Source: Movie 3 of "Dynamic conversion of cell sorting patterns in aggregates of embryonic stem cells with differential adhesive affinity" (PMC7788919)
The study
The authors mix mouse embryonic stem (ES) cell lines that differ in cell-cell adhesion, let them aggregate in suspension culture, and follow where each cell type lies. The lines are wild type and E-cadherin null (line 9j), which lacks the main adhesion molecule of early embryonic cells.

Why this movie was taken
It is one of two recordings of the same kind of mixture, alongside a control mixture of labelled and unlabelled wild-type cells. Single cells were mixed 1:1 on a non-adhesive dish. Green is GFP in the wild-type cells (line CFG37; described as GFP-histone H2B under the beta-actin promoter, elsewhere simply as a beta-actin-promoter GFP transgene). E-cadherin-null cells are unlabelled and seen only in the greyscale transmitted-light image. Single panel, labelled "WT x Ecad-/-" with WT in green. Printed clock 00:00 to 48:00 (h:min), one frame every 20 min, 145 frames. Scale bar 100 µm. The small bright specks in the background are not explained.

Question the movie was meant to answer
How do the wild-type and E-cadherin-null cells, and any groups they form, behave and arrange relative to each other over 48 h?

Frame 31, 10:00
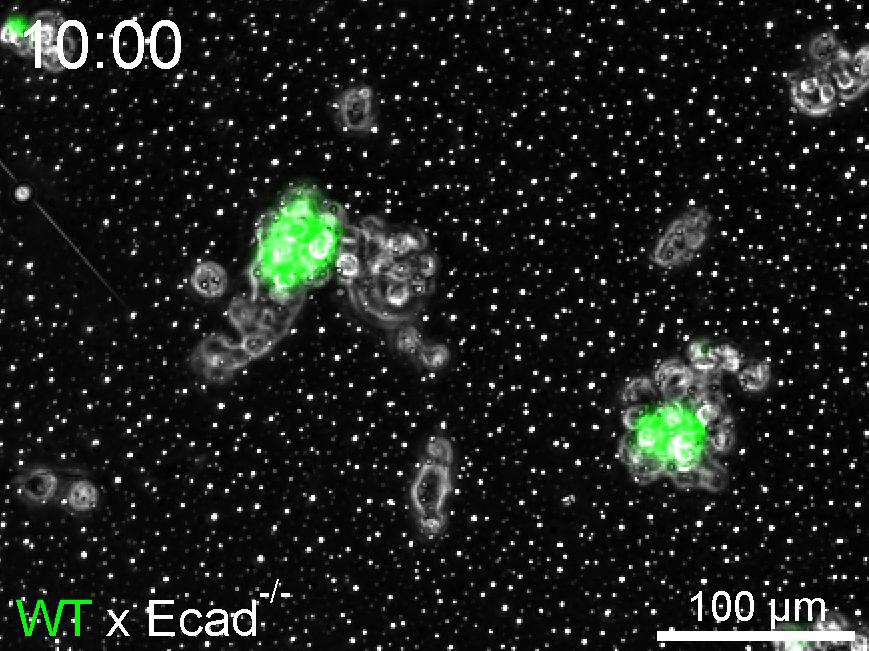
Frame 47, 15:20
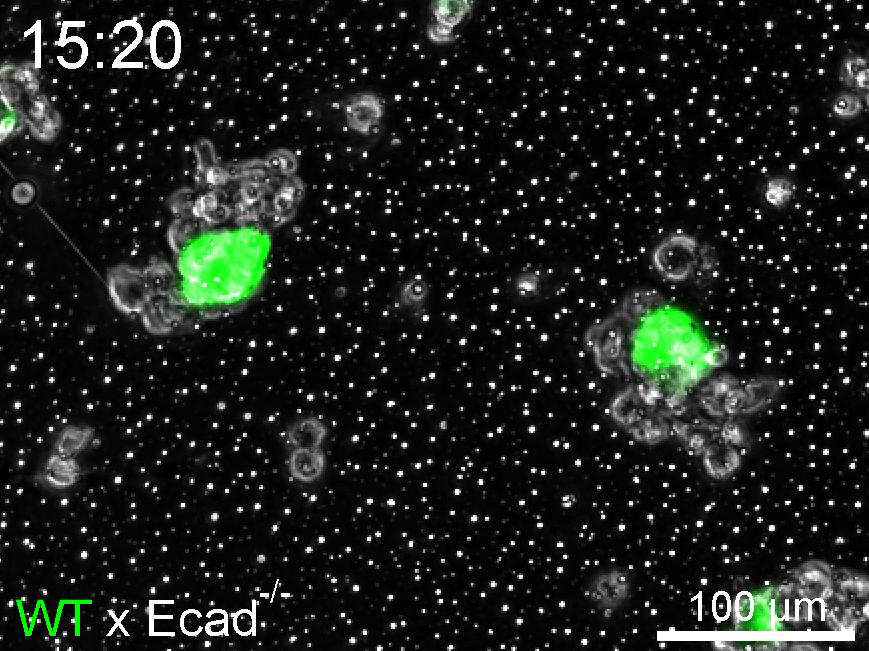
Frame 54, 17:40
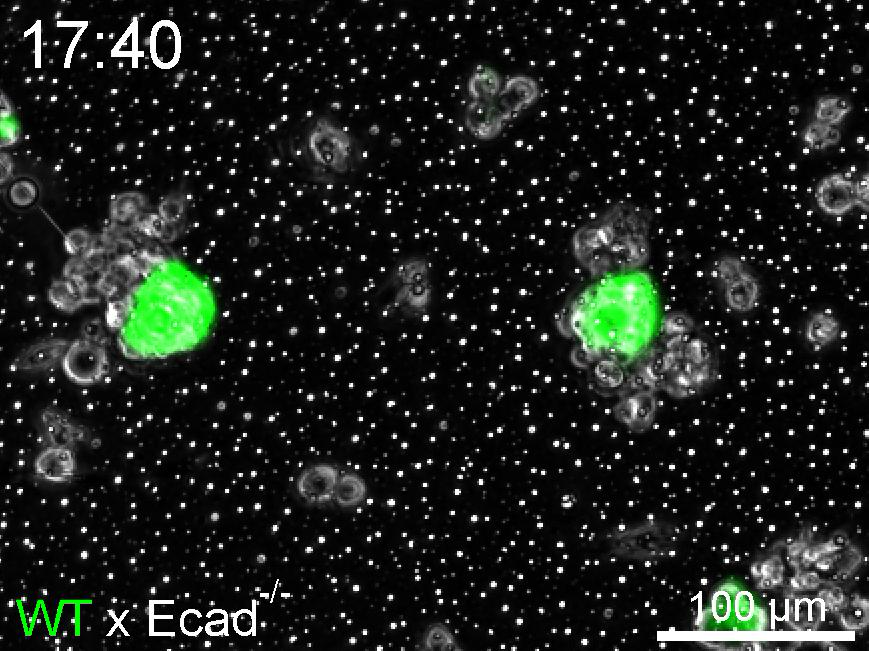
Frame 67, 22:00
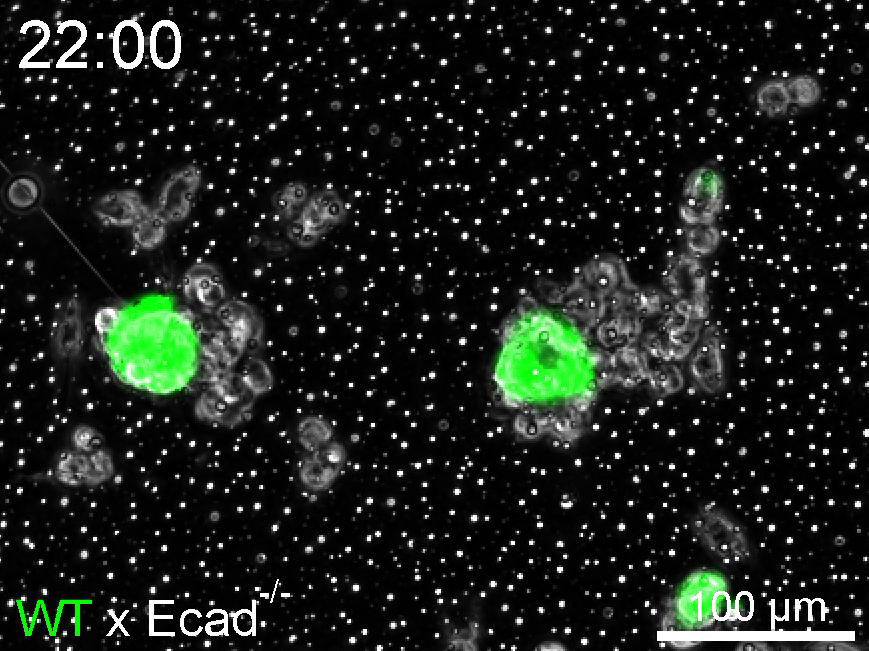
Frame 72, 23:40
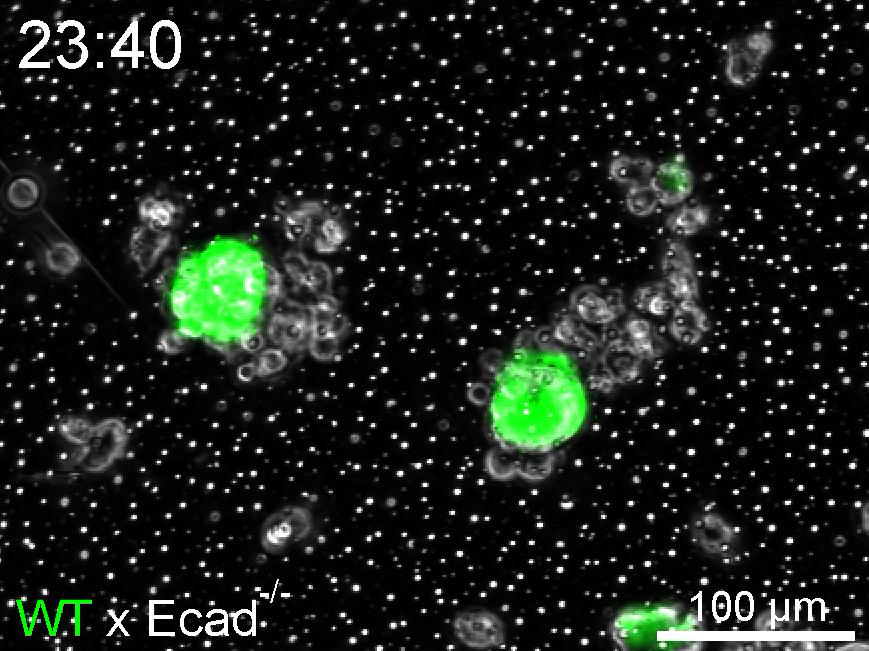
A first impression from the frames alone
Null cells behave like a partly wetting material and never keep a full coat. Frames: null cells ring the right core at 10:00, are lopsided by 15:20, hang as a raft on one side from about 22:00 to 33:00, and still leave stretches of the fused core bare at 48:00. Established knowledge: differential adhesion predicts the less cohesive population tends to surround the more cohesive one if cross-adhesion is sufficient; weaker cross-adhesion gives partial coverage. Inference: wild-type-null adhesion may be too low for spreading, or null-cell activity may keep removing the coat. Loss of coverage after it formed argues against simply slow spreading.

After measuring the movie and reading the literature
Weakly sticky cells form an incomplete coat
In this movie, cells lacking the adhesion molecule E-cadherin covered on average about three quarters of the visible edge of the normal-cell clumps and rarely all of it; full rims appeared only briefly, and in a single focal plane the cause cannot be told.

The tests that would settle the cause are missing: 3D coverage, adhesion between the two cell types, contact angles and tracked null cells. The coverage score was not run on the wild-type control. What follows is a description of an edge in one focal plane.

The wild-type cells gather into compact green cores with E-cadherin-null cells around them in loose groups. The first reader said that a null coat formed, was lost, became a one-sided raft and left bare core at 48 h, and read this as partial wetting.

The incomplete coat is real in the plane. In a 10 µm band the median covered fraction was 0.78 here and 0.75 in the second recording; only 6% of core-frames in each (226 and 161) were essentially complete. Empty discs scored near zero and visibly complete rims 1.00. Full rims did occur in 4 of 5 tracks, but for four frames at most.

The loss is less clear. The right core fell from 0.83 to 0.66, the fused core from 0.83 to 0.68, and the main core of Movie 2 slightly, from 0.85 to 0.81 with a dip. The left core rose from 0.73 to 0.94, partly while the neighbour's raft pressed on it. Thus 3 of 4 multi-bin tracks end lower, which counts against my view of a coat that merely fluctuates. The raft at 22:00 coexisted with 0.86 coverage, and coverage at 48 h is 0.61-0.83 depending on threshold.

The sector pattern decorrelates over one to two hours, but one-frame changes are already large (SD 0.11-0.13). Core rotation and scoring noise are not separated from null-cell movement. Null-cell shortage is unlikely in the plane, with no correlation in either recording, but 3D supply is unknown.

I favour a loose, weakly cohesive cloud, many cells lying near the dish, at about 0.45. Partial wetting, hidden cover above or below, and a change in the wild-type surface remain open. The lab's assumed adhesion ranking predicts full envelopment, so ranking, motility or projection must account for the gaps; the movie cannot say which.

The paper describes the loosely gathered cloud but not its coverage. Its main result is a later reversal with wild-type cells outside by 48 h; in these two recordings the green mass is still central at 48 h. Figs. 5 and 6, which include this mixture in fixed aggregates, were read only in text. PMC3925315 reports bordering without envelopment for E-null with N-null cells. This is a modest new case of a known kind.

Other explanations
1. Equilibrium partial wetting (about 0.2). For: incomplete coverage with excess null cells, long-lived rafts. Against: full rims recur briefly; the lab's assumed ranking WT-WT > WT-null > null-null predicts full envelopment. Contact angles untested.
2. Projection or settling (about 0.12). Null cells may lie above or below the core. One focal plane cannot exclude it; in-plane gaps are real (controls near 0).
3. Wild-type surface becoming less sticky as it compacts or polarises (about 0.12). For: 3 of 4 multi-bin tracks end lower; last bins 0.68 in both recordings. Against: left core rises; no actin imaged here.
4. Scoring noise and focus (about 0.06) as the source of the fluctuation, not of the average gap: one-frame SD 0.11-0.13; 48 h value spans 0.61-0.83.
5. Too few null cells (about 0.05). Against: excess in 2D and no correlation in either recording; 3D supply unknown, single frames near 1.

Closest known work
Nearest: PMC3925315 (opened in passages), same lines. WT/E-null described as enveloped; E-null/N-null spheroids segregate and only border in 82% (17% envelop), explained by adhesion ranking. Left as new: a measured edge coverage of about three quarters over time in the WT/E-null pair, in one lab's two recordings. PMC7788919 (opened, source): same movie, the loose cloud and the later reversal, no coverage measurement. PMC10403547 (opened in passages): 3D segregation set by tissue surface tension in other cells. PMC5537356 and PMC8624153: search results only, not opened. That differential adhesion allows partial engulfment is established knowledge from memory.

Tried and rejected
First coverage run had a wrong scale and core-signal leakage; discarded and repeated. One-way loss in every core: rejected by the left core, but 3 of 4 multi-bin tracks end lower, so a loss in some cores is not excluded. My earlier wording that gaps move and close within 1-2 h is withdrawn as a shown fact: noise and core rotation were not separated. Coverage limited by attached null area: no correlation in two recordings. Specks: control discs near 0. Core edge is uncertain by a few pixels through green saturation. Contact angles not measured.

